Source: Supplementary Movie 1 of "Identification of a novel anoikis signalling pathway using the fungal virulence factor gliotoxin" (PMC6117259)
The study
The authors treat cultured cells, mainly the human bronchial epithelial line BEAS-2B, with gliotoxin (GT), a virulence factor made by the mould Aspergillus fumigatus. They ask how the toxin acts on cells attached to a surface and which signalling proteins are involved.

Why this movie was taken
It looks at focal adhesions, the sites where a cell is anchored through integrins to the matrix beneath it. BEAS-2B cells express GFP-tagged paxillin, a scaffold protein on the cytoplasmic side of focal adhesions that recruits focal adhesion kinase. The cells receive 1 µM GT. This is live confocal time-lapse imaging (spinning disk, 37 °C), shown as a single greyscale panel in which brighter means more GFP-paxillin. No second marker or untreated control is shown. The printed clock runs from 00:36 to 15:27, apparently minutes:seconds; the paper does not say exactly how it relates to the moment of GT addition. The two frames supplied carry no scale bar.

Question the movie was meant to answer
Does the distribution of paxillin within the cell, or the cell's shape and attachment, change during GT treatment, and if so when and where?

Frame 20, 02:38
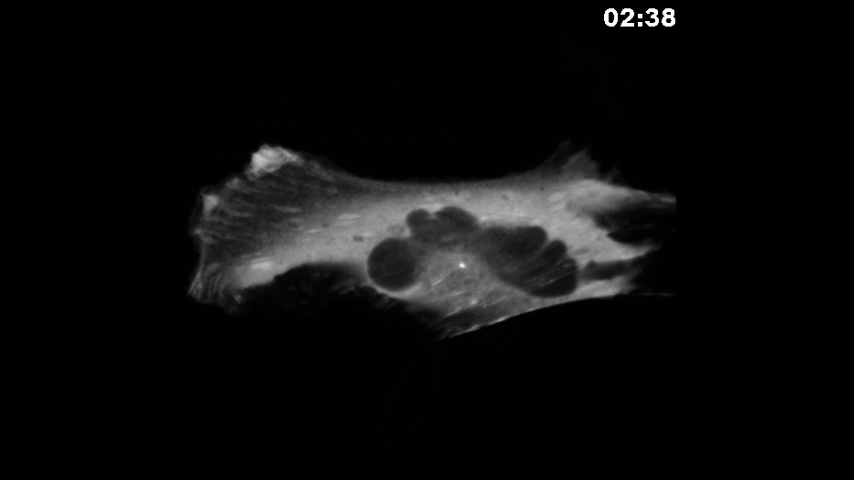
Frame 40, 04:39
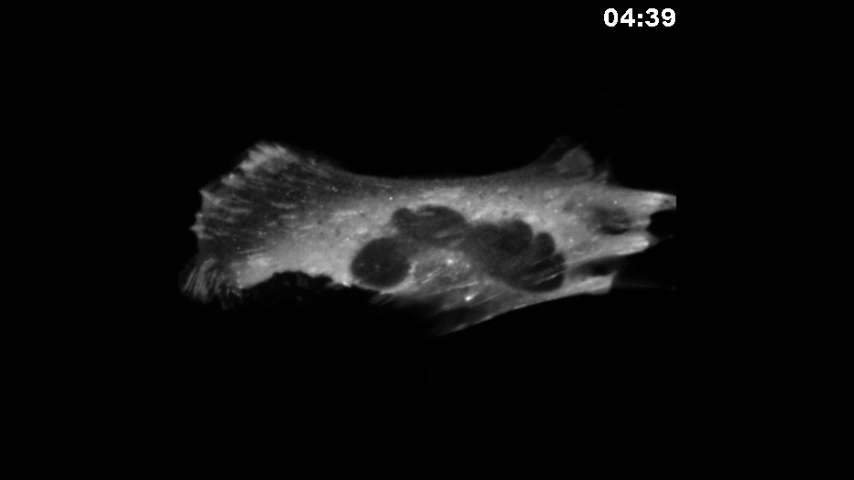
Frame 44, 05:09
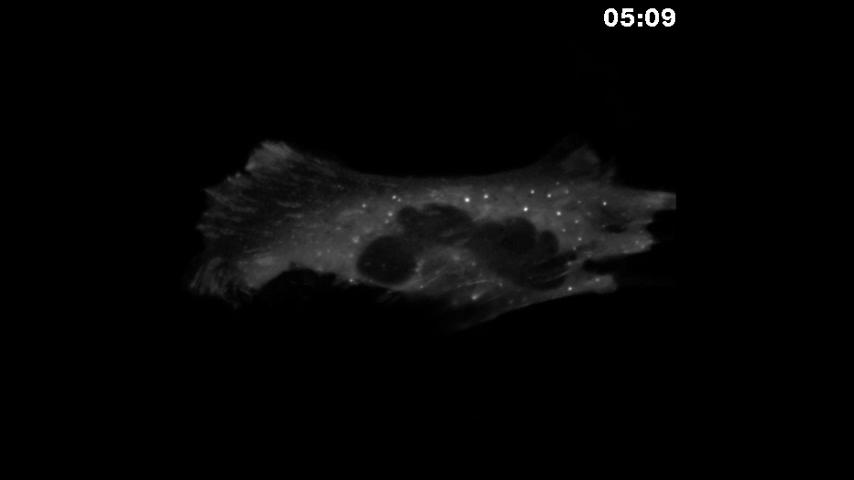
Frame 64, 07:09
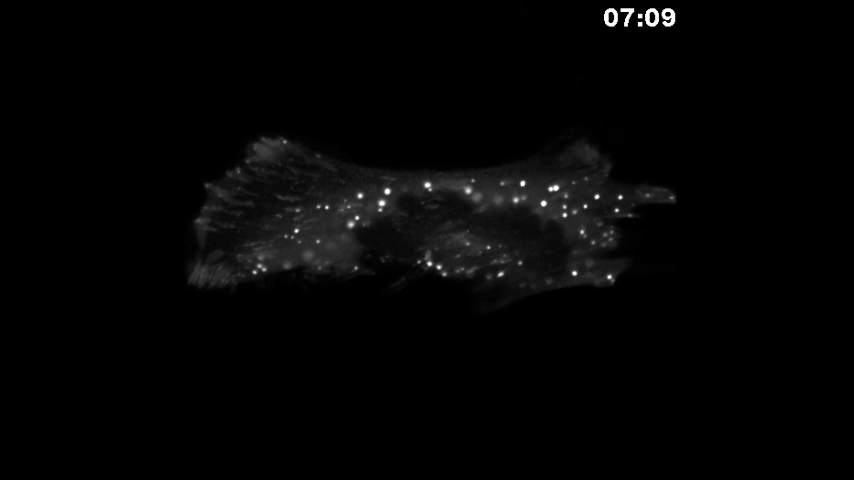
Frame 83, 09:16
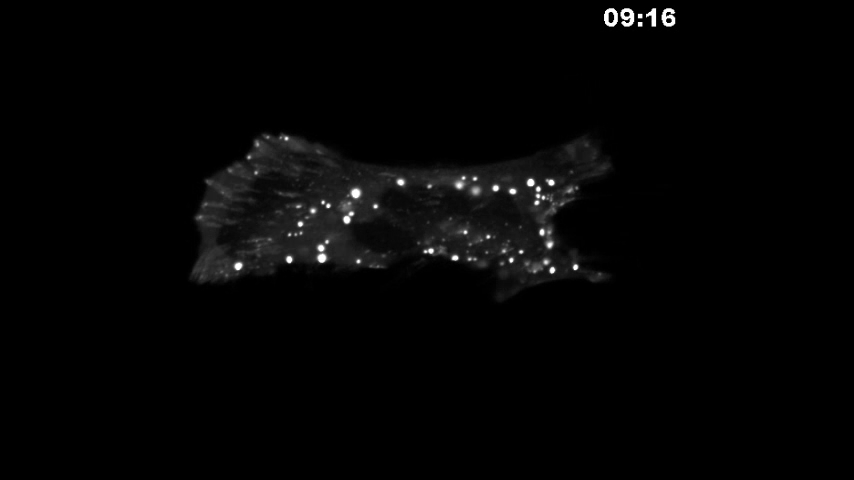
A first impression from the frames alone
Paxillin bodies appear in stages: smooth haze, then grainy haze, then discrete bodies that coarsen. Seen: the haze is fairly smooth at 04:08 and grainy with fine puncta at 04:39. By 05:09 many compact bodies are present over a wide area, and later bodies are fewer per area in places but larger. Such a near-synchronous onset without a travelling front is what crossing a solubility threshold would look like, and it is less expected from vesicles forming one at a time at adhesions. Known: paxillin carries zinc-binding LIM domains, and gliotoxin is a redox-active compound whose reduced dithiol can bind zinc. Inference: toxin-driven thiol or zinc chemistry could make paxillin demix. A stress response or overexpression could also do it.

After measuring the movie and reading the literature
Toxin-treated cell gathers adhesion protein into droplet-like bodies
In the one filmed lung-lining cell given the mould toxin gliotoxin, an adhesion protein gathers within about a minute into round, growing bodies, a few of which seem to merge while many anchoring sites at one end stay visible, which fits droplets forming from dissolved protein slightly better than vesicles but has not been tested with a membrane marker.

The tests that would decide this, a membrane marker at onset, FRAP, untreated and GFP-only cells, cannot be run: there is one movie of one cell. Everything below is narrowed to that cell.

Paxillin is a soluble scaffold that shuttles between cytosol and adhesions. The authors read its bright bodies after gliotoxin as endocytic vesicles. The first reader saw smooth haze, then grain, then bodies, and suspected demixing.

The appearance of bodies is real. Over 30 distinct images, 30 s apart, round puncta stay at 9-13 until 04:08, then rise to 21, 49, 71 and eventually 100. The intermediate 'grain' is not separable from focus by texture, and the striking darkening at 05:09 is a near-uniform display change.

The bodies grow: 14 of 29 could be followed for two minutes and gained about 3-fold. One pair clearly merges and becomes round within 30 s; two more probably do, while 12 of 37 close-pair sightings stayed separate. Haze falls 1.7- to 2.9-fold between 05:09 and frame 102, with adhesion streaks at the left end still visible.

Several measurements cut the other way. Haze relative to streaks was drifting down before any bodies formed, and the streaks themselves brighten, so focus or cell thinning may explain part of the loss. Onset runs right and centre before left by roughly 30-90 s, so it is not fully synchronous. Bodies become fewer as the cell shrinks, so lower density is not shown. First bodies are no nearer to adhesions than chance, but adhesions are dense and the test is weak.

The paper's endosome evidence is also limited. Fig. 4b, another cell at 30 min, shows paxillin capping some endosome rings, 'partially'. EEA1 was stained with pFAK, not paxillin, and the 7-min cell in Supp. Fig. 6B has no large bodies. Soluble paxillin coating existing endosomes would explain much of the movie too.

The nearest known result is p130Cas droplets that contain paxillin and fuse, arising from adhesions without toxin. In vitro, FAK phase separates with paxillin but paxillin alone does not. What remains new is the toxin setting, rapid onset and a possible cytosolic source. Reduced gliotoxin can eject zinc and binds integrins by disulphides, but no zinc or thiol test on paxillin exists here.

Best reading: condensation from the cytosol, about 55%; a specific zinc or thiol cause, below 15%.

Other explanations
1. Soluble paxillin recruited onto existing endosomes or autophagosomes, about 20%. For: explains haze loss, distributed onset, growth, merging and the Fig. 4b contacts. Against: bodies look solid, without resolved rims, but saturation and resolution make this weak.
2. Endocytic vesicles carrying paxillin from adhesions (the authors' reading), about 17%. For: Fig. 4b crescents against mRuby-Endo-14 rings; right-end adhesions do disappear as that end retracts. Against: the legend says 'partially'; many green puncta in the merge have no red partner; left-end streaks persist while bodies grow. The null distance test does not exclude it, because adhesions are dense.
3. Solid aggregation of overexpressed or modified protein, about 5%. For: 12 of 37 close-pair sightings stay separate. Against: one clear merger that becomes round within 30 s.
4. Focus or display artefact for the bodies, about 3%. The dimming and part of the haze change are of this kind; contrast, counts and tracked growth are not.

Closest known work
Nearest: PMC12201949 (opened): p130Cas-driven cytoplasmic droplets containing paxillin and FAK, which fuse and exchange. Same: cytoplasmic paxillin-containing liquid bodies in live cells. Differs: they emerge from focal adhesions, in fibroblasts without a toxin. Left as new: the toxin setting, the onset within about a minute across the cytoplasm, and a possible cytosolic source, all in one cell.
PMC8791637 (opened): FAK phase separates in vitro and paxillin enhances it; paxillin alone did not turn cloudy, which argues against paxillin demixing by itself.
PMC3460167 (opened): GFP-paxillin aggregates within 100 s of ATP in osteoblasts; same speed and probe, but in membrane protrusions, transient, most paxillin staying cytosolic.
PMC5458201 (opened): paxillin routed from adhesions to autophagosomes; the vesicle precedent.
PMC10500201 (opened): review, reduced gliotoxin chelates or ejects zinc; nothing on paxillin in the passages read.
PMC6117259: the source, opened.

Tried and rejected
Haze loss beginning only after the bodies: rejected on rechecking all images; the ratio to streaks drifts down from 01:08. A 2.7- to 4.7-fold haze loss: too strong, because the streak reference rises; raw 1.7- to 2.9-fold kept. The 05:09 drop as depletion: a near-uniform display step. The 04:39 grain by overall texture: not distinguishable from focus. First distance-to-adhesion test: mask too broad, 72% of cytoplasm within 4 px; stricter mask, 49%, still weak. First left-haze region lay at the cell edge; replaced. Automatic merger census: too crude for a rate. Total fluorescence: unusable because of rescaling and saturation. Pure ripening: not shown, since bodies grow while their number still rises. No spatial order: rejected, since the right and centre lead.

